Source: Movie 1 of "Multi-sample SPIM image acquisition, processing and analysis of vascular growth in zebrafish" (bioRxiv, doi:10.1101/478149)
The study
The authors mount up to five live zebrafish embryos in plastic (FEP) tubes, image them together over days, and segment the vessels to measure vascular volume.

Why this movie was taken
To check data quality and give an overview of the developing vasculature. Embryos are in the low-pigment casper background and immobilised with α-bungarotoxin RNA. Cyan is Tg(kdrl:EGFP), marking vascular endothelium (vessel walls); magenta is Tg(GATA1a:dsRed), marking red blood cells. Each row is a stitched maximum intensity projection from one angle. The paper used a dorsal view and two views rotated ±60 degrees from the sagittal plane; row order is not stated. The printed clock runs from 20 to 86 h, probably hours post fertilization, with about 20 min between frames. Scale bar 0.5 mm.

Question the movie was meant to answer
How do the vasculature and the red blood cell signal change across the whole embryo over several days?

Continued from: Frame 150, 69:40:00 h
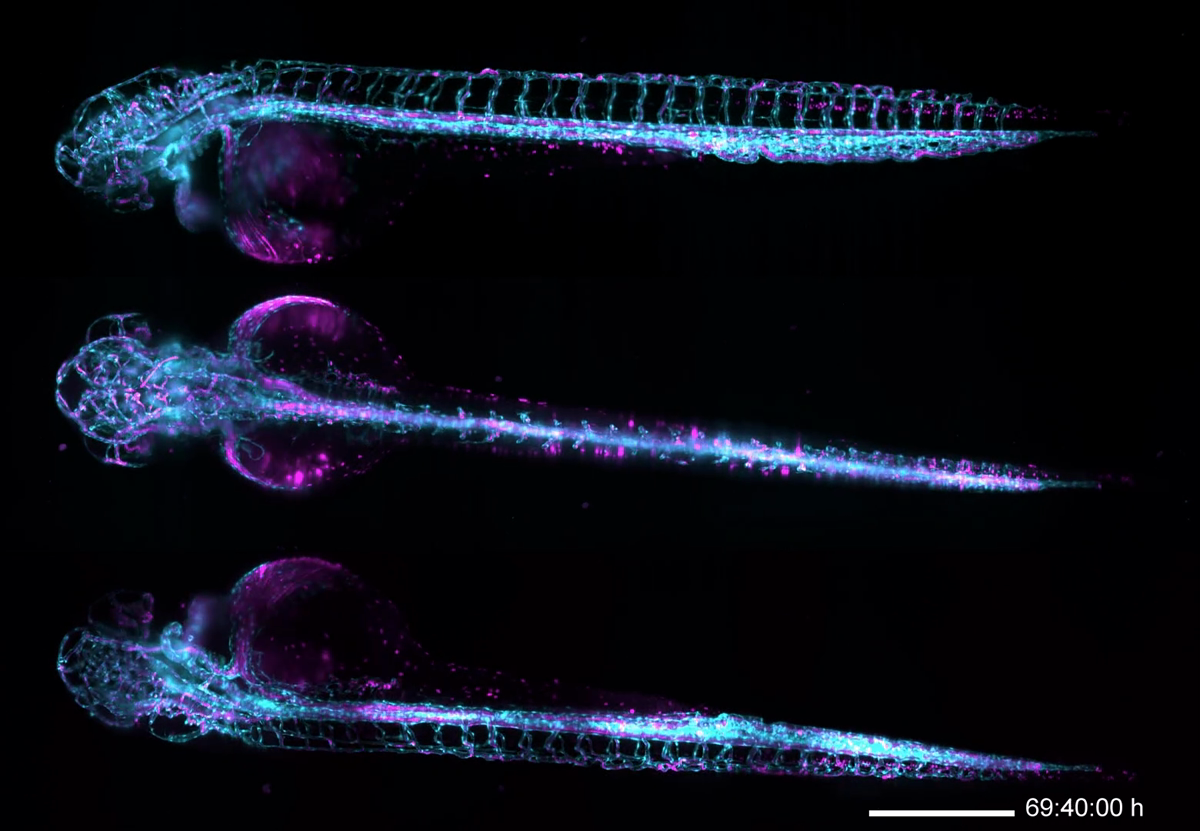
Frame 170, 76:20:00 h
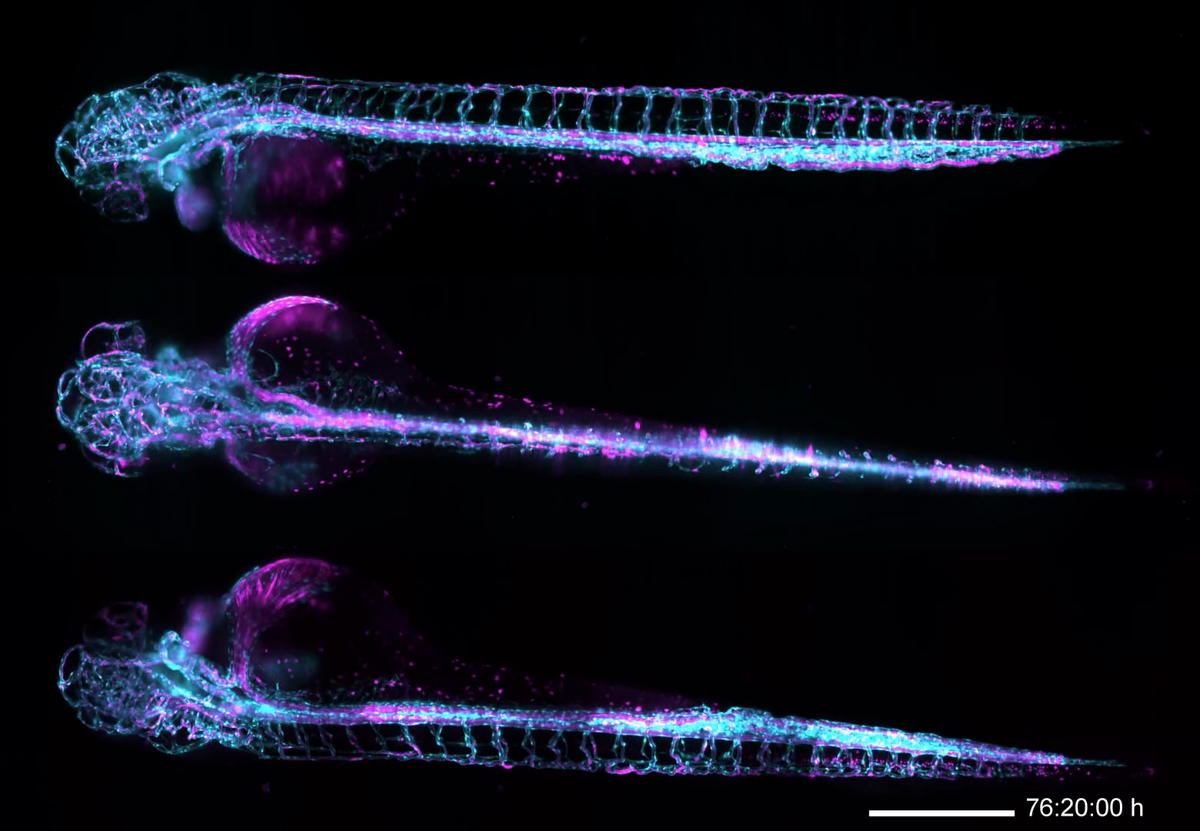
The embryo is routing more blood through its established network while its new organ vessels take shape. gata1:dsRed strengthens in the axial vessels, in longer stretches of the dorsal longitudinal vessel, and in the blurred heart region ahead of the yolk, so more red cells are probably in active circulation. In the tail, the ventral channel of the plexus brightens until, by about 76 h, red cells line an unbroken loop from the axial artery around the tail end and back along the plexus's ventral edge. The cross-branches between them carry less signal, so flow has probably concentrated in one main return route as the plexus matures.

Beside the anterior yolk, the pectoral fin arch becomes a wider loop, still mostly empty of red cells. The mesh over the dorsal yolk extends backward, fitting the subintestinal plexus, which elsewhere sprouts from the posterior cardinal vein and reaches its mature basket form at about 3 days (PMC4689221).

Red cell clusters fade on one yolk flank but persist on the other. Clearance may contribute, but the head and trunk also begin to roll, most clearly from about 75 h, which changes what each view captures. The endothelial tail tip advances only about 0.1 mm, so elongation continues to slow.

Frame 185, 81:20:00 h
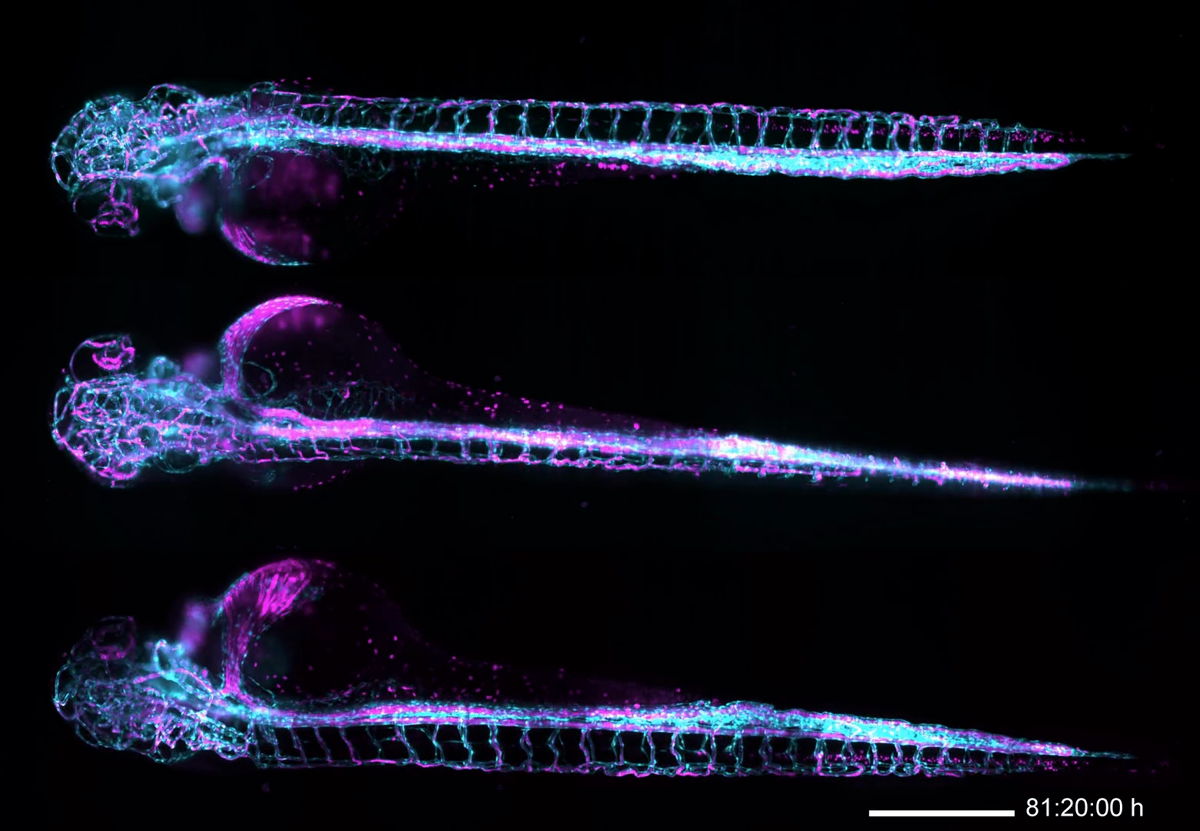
The embryo is now perfusing its finer organ beds more fully, while growth of the axis has nearly stopped. In the eye, whose vessels already carried some red cells, gata1:dsRed brightens from about 78 h and fills a bright inner loop, probably hyaloid vessels around the lens. The head rolls at the same time and brings this eye into view, so only part of the gain is likely to be better supply. Red cells also enter the subintestinal plexus over the yolk, outlining its outer vessel and some branches at about 78 to 80 h, then fade while the endothelium remains. That plexus is therefore connected and open in part, but its filling is intermittent.

Red cells now fill many intersegmental vessels from end to end in the same frame, where single vessels filled before, so the trunk ladder is carrying blood more regularly. They also load the anterior axial vessels and the common cardinal vein, where parallel streaks over the yolk suggest blood in motion rather than a static pool.

The trunk ladder swings into the dorsal view between about 76 and 79 h, confirming that the embryo is rolling, and some brightening reflects this. The tail tip advances under 0.05 mm.

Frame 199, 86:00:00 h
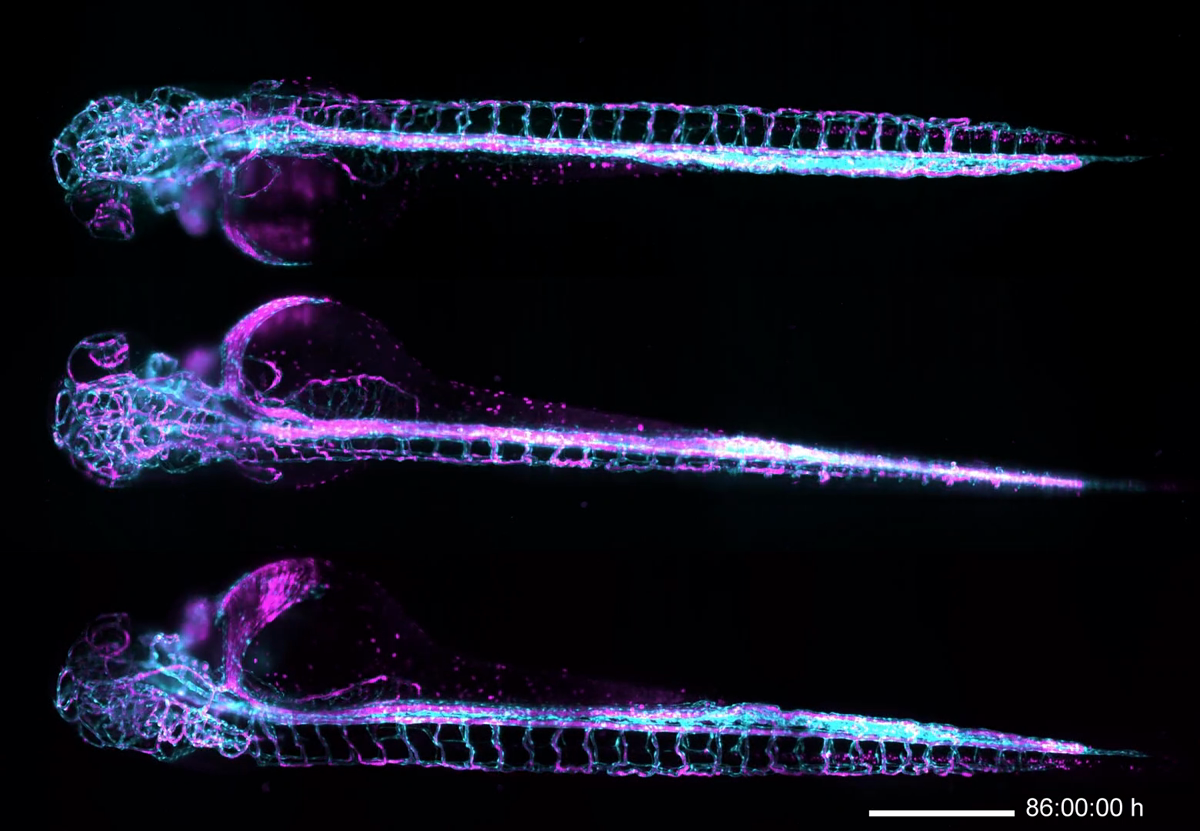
The embryo is opening its newest organ beds to blood while its main vascular layout holds. gata1:dsRed appears in a short stretch of the subintestinal plexus at about 82 h, then lines its outer vessel from about 83 h and stays there to 86 h, while many cross-branches remain largely endothelium only. The earlier intermittent filling has therefore become more sustained along this route, probably because its lumen and connections now carry steady flow, though resistance may still limit the side branches.

Red cells also enter the pectoral fin loop, clearly by about 85 h, some 15 h after its endothelium had formed an arch and well over a day after its first sprout. Both beds show the signal from more than one angle, so rolling alone cannot explain it. Brain vessels are also more continuously outlined.

On one flank the common cardinal vein stays loaded with red cells and broad toward its outer end, so its narrowing, noted earlier in the other side view, is not complete on both sides, although the roll changes how each is seen. The tail tip gains only about 0.05 mm.

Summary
The embryo builds vessels first and fills them with blood later. Endothelial cells (kdrl:EGFP) form an axial cord and sprout between somites, while erythroid cells (gata1:dsRed) develop in the posterior trunk. At 20 h, short sprouts stand above the cord and red cells remain packed near their birthplace. From about 27 h, moving red cells appear at the anterior yolk flanks and collect at the heart inlet. Sprouts join first in mid-trunk, so the dorsal longitudinal vessel spans most of the trunk by about 31 h and nears the tail tip by 36:40. The common cardinal veins spread over the yolk by 42:40, then narrow incompletely. The tail extends the same ladder as it straightens, with elongation almost stopped by 81 h. Red cells reach the head by about 42 h, touch the trunk ladder at about 52 to 53 h, and line the tail's artery and ventral plexus between 57 and 69 h. Eye vessels carry some by 66 h, and the subintestinal and pectoral fin vessels fill between 78 and 86 h.

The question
The movie answers this clearly for layout and partly for amount. The vasculature changes from a cord with short sprouts (20 h) to a nearly complete trunk ladder (42:40), an extended tail (53 h) and a dense network with organ beds (76:20, 86 h). Red cell signal moves from the posterior trunk to the yolk and inflow veins (36:40, 42:40), then into the head (53 h), the tail loop and single intersegmental vessels (61:20, 69:40), and finally most of the network (81:20, 86 h). Projected brightness cannot give vascular volume or red cell number: reporter levels, overlap and rolling all contribute, and some dsRed spots are not blood. Flow is inferred from streaks and from signal that changes between frames; speed is not resolved at 20 min intervals. One embryo cannot show variation between animals.

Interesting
First, intersegmental vessels join dorsally by about 31 to 36 h but show hardly any red cells until 52 to 53 h, and fill from end to end only from about 58 h, one at a time. In other work the dorsal vessel is fully lumenised by 48 h, and α-bungarotoxin RNA alone does not disturb this (PMC8977097). Too few circulating red cells or plasma-only flow is therefore likelier than late lumen opening. In the study's companion movie, one other embryo has red cells in its dorsal vessel by about 50 h, so timing varies. Fast imaging with a fluorescent plasma tracer would separate the causes.

Second, many dsRed spots are probably not circulating blood. A row between the tail's intersegmental vessels from about 40 h, and scattered spots over the posterior yolk and below the trunk, keep their places between frames; a similar row appears in another embryo of the companion movie. Resident cells with reporter activity or autofluorescence, perhaps xanthophores in the row, seem likelier than escaped blood. The spots beyond the tail tip rearrange and may be a different, motile population. Imaging siblings without dsRed, with spectral detection and a xanthophore marker, would test this.

Third, patches of red cells at the trunk–tail junction stay in place for hours while other cells already circulate, and fade only after about 57 h. They may be held by adhesion at their birthplace or trapped in vessels without through-flow. I have moderate confidence that they are retained and low confidence in why. Photoconverting these cells and following their release alongside plasma flow would test it.

